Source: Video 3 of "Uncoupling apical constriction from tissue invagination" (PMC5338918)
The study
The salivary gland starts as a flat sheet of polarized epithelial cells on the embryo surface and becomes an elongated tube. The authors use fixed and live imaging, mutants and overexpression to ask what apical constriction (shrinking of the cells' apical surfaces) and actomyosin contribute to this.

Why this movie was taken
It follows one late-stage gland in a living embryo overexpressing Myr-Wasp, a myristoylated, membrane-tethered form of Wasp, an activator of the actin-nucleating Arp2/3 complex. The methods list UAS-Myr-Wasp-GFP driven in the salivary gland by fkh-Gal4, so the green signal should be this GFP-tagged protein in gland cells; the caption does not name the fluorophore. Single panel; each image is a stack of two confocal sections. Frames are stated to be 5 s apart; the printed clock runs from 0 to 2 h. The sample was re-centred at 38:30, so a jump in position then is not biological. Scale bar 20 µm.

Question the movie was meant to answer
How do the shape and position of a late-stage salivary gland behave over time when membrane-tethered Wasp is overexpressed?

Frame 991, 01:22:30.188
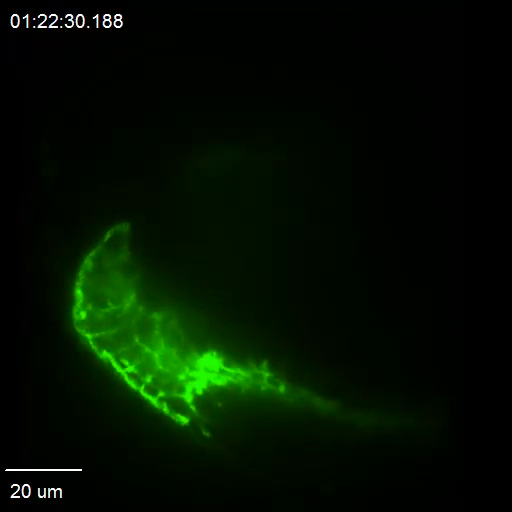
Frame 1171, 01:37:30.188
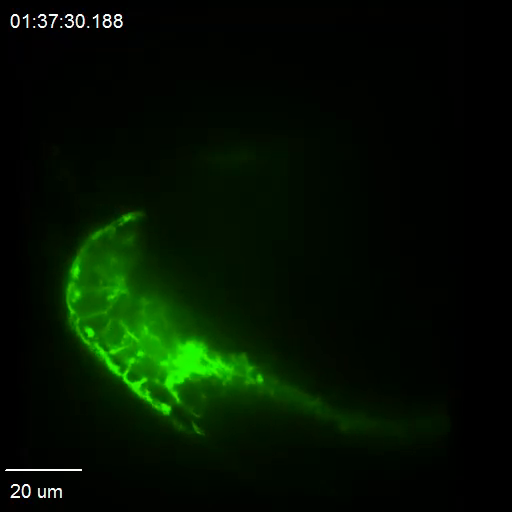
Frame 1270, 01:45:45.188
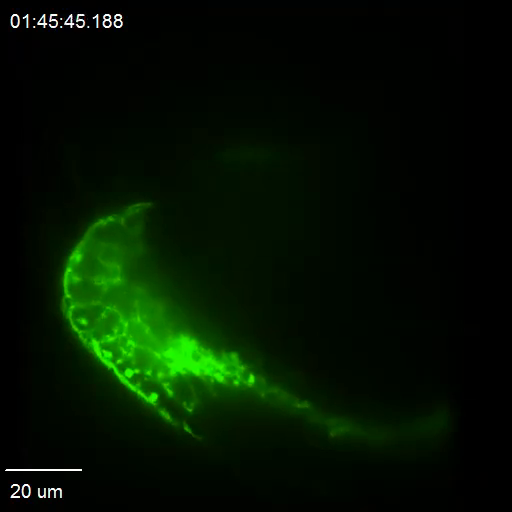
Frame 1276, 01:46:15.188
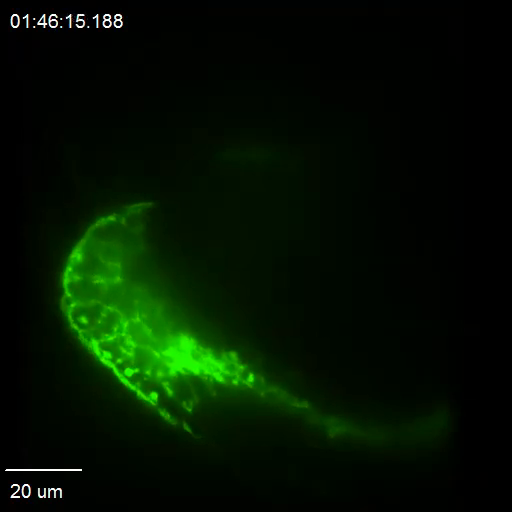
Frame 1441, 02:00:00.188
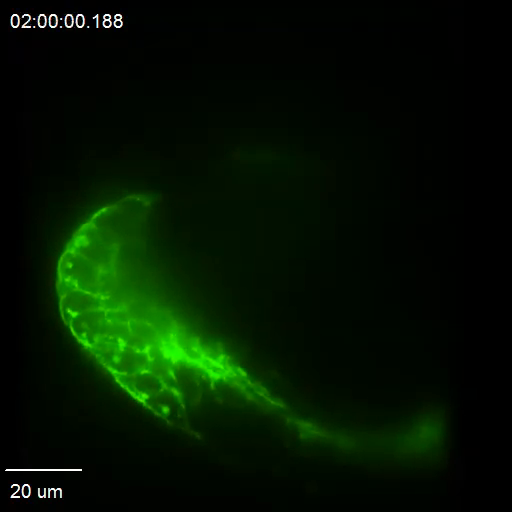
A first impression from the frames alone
Knob-ended basal infoldings may pinch into Myr-Wasp-rich bodies, then resolve. Seen: short walls stand on the rim, several with bright inner ends. From about 01:40 separate round bodies, about 1-2 µm or slightly more, occupy the same row while the walls become less clear. By 01:53-01:56 several bodies are spaced along the row, and by 02:00 thin-walled compartments largely replace them. Known: Arp2/3-driven branched actin takes part in endocytosis and membrane remodelling. Inference: membrane-tethered Wasp could deepen basal folds until they round up or pinch off, so the bodies would be a late, local and reversible product of excess Wasp. Tilted sections through the same walls remain a serious alternative. Neither scission nor fusion back into the surface is seen directly.

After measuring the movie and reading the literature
Bright membrane knobs separate from gland edge
In one fly salivary gland making too much membrane-tethered Wasp, 2 of 5 followed bright knobs about 2.5 micrometres wide clearly lost their visible link to the gland's outer edge and two more did so partly, but two merged optical sections cannot show whether any was cut free or whether Wasp caused it.

Whether any knob is cut free, and whether Wasp causes it, cannot be tested here: the movie merges two optical sections of one gland, and no matching live control exists among the paper's movies.

The gland carries GFP-tagged, membrane-tethered Wasp and, according to the paper, slips back out to the embryo surface. Late in the movie its outer rim bears bright knobs. The first reader proposed that these are basal folds that pinch off and later resolve.

The knobs and their visible separation are in the images. I followed five. Two separated clearly, two partly, and one was already mostly free but fluctuated. The clearest is merged with the rim until frame 1231; by 1351 the bridge has fallen to 15% of its height above background and its centre has moved from under 1 µm to about 3 µm inward, at a width near 2.5 µm. Automatic seeding gave the same direction: 6 of 14 free spots had been merged 7.5 min earlier, while 1 of 15 merged in the next 7.5 min. These are only about three bodies against one, so the support is modest. The rim stays sharp, and row texture persists through the main separation (0.90-0.92), but mid-cell texture changes more (0.79), so motion through the plane is not excluded.

Several results go against the reading. The clearest body keeps a beaded tail into the gland after leaving the rim, so it looks as much like lateral wall rounding up as a pit pinching off. Its link partly returns, to 43%, by frame 1411. Similar spots occur much earlier, though counts are highest late. The 'resolution' is mostly dimming in place while the rim and whole row dim too, which suggests a shift of plane. One anchor, matching the fluctuating body, did merge again.

My preferred account is rounding and retraction of membrane that may remain attached out of plane (about 0.45). A section drifting across fixed ridges is a strong rival (about 0.35); true scission is about 0.13. 'Basal' is unsafe: Fig 6M puts this rim on the surface of an evaginated gland, yet externalised fog-mutant glands can keep their lumen inside.

The paper reports only evagination, and its stills skip this period. Its membrane-GFP control is smooth but fixed, earlier and internal. The nearest known result is membrane tubules and vesicles induced by Toca-1 with N-WASP in cultured cells; surface tubules budding into vacuoles are known in fly embryos. What is left as new is a description in one gland.

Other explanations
1. Tilted or drifting section through ridges or walls that do not change shape. FOR: two merged sections; moving gland; mid-cell texture 0.67-0.79 in several intervals; regional final dimming; fluctuating links of B and C. AGAINST: rim stays sharp, row texture 0.90-0.93, staggered separations, tail remodelling, more separations than mergers, though one-way drift could mimic the last. About 0.35.
2. True scission into large Wasp-rich endocytic or macropinocytic bodies. FOR: A's link falls to 0.15 and it stays round for minutes. AGAINST: no cut seen in depth, no hollow centre, slow, tail persists, link partly returns, no uptake marker. About 0.13.
3. Aggregates of overexpressed GFP protein or lysosomal bodies. FOR: dense and bright. AGAINST: wall-like, tailed starting shapes. About 0.05.
4. Compression or display artefact. AGAINST: followed over tens of kept frames. About 0.02.

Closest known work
Nearest, PMC2921345 (opened in part): Toca-1 with N-WASP in cultured cells induces membrane tubules and motile vesicles. Same: excess WASP-family protein with membrane remodelling. Differs: Toca-1 co-expression, cell lines, motile vesicles.
- PMC3753550 (opened in part): apical tubular invaginations bud into vacuolar structures in cellularising Drosophila embryos. Differs: early stage, no Wasp excess, dynamin dependence shown.
- PMC4686765 (opened in part): Arp2/3 and WASp on secretory granules fused to the apical membrane of larval salivary glands. Differs: secretion, loss of function.
- PMC10501449 (opened in part): fusion pores of large secretory vesicles in larval glands. Differs: stage and direction.
- PMC5962816 (opened in part): macropinosomes, mostly 1-4 µm, in embryonic hemocytes. Differs: cell type, uptake proven.
Left as new: only a description of slow knob separation, about 2.5 µm, in one Myr-Wasp gland; my searches found no paper describing it.

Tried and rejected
- Curvature-based blob count: no clean rise; it also picks wall junctions and misses visible bodies.
- 'Late only': rejected by isolation-based counts, which show early maxima too.
- Signal conservation: untestable, peaks near clipping.
- Gross defocus as the cause: rejected by stable rim slope. Out-of-plane motion: not rejected.
- Symmetric appearance and loss of the link: automatic anchors favour separation, 6 of 14 against 1 of 15, with few distinct bodies.
- Return to the rim: not seen for A or D in frames 1396-1441; one automatic anchor, matching C, did merge.
- Videos 1 and 2: unusable as controls.

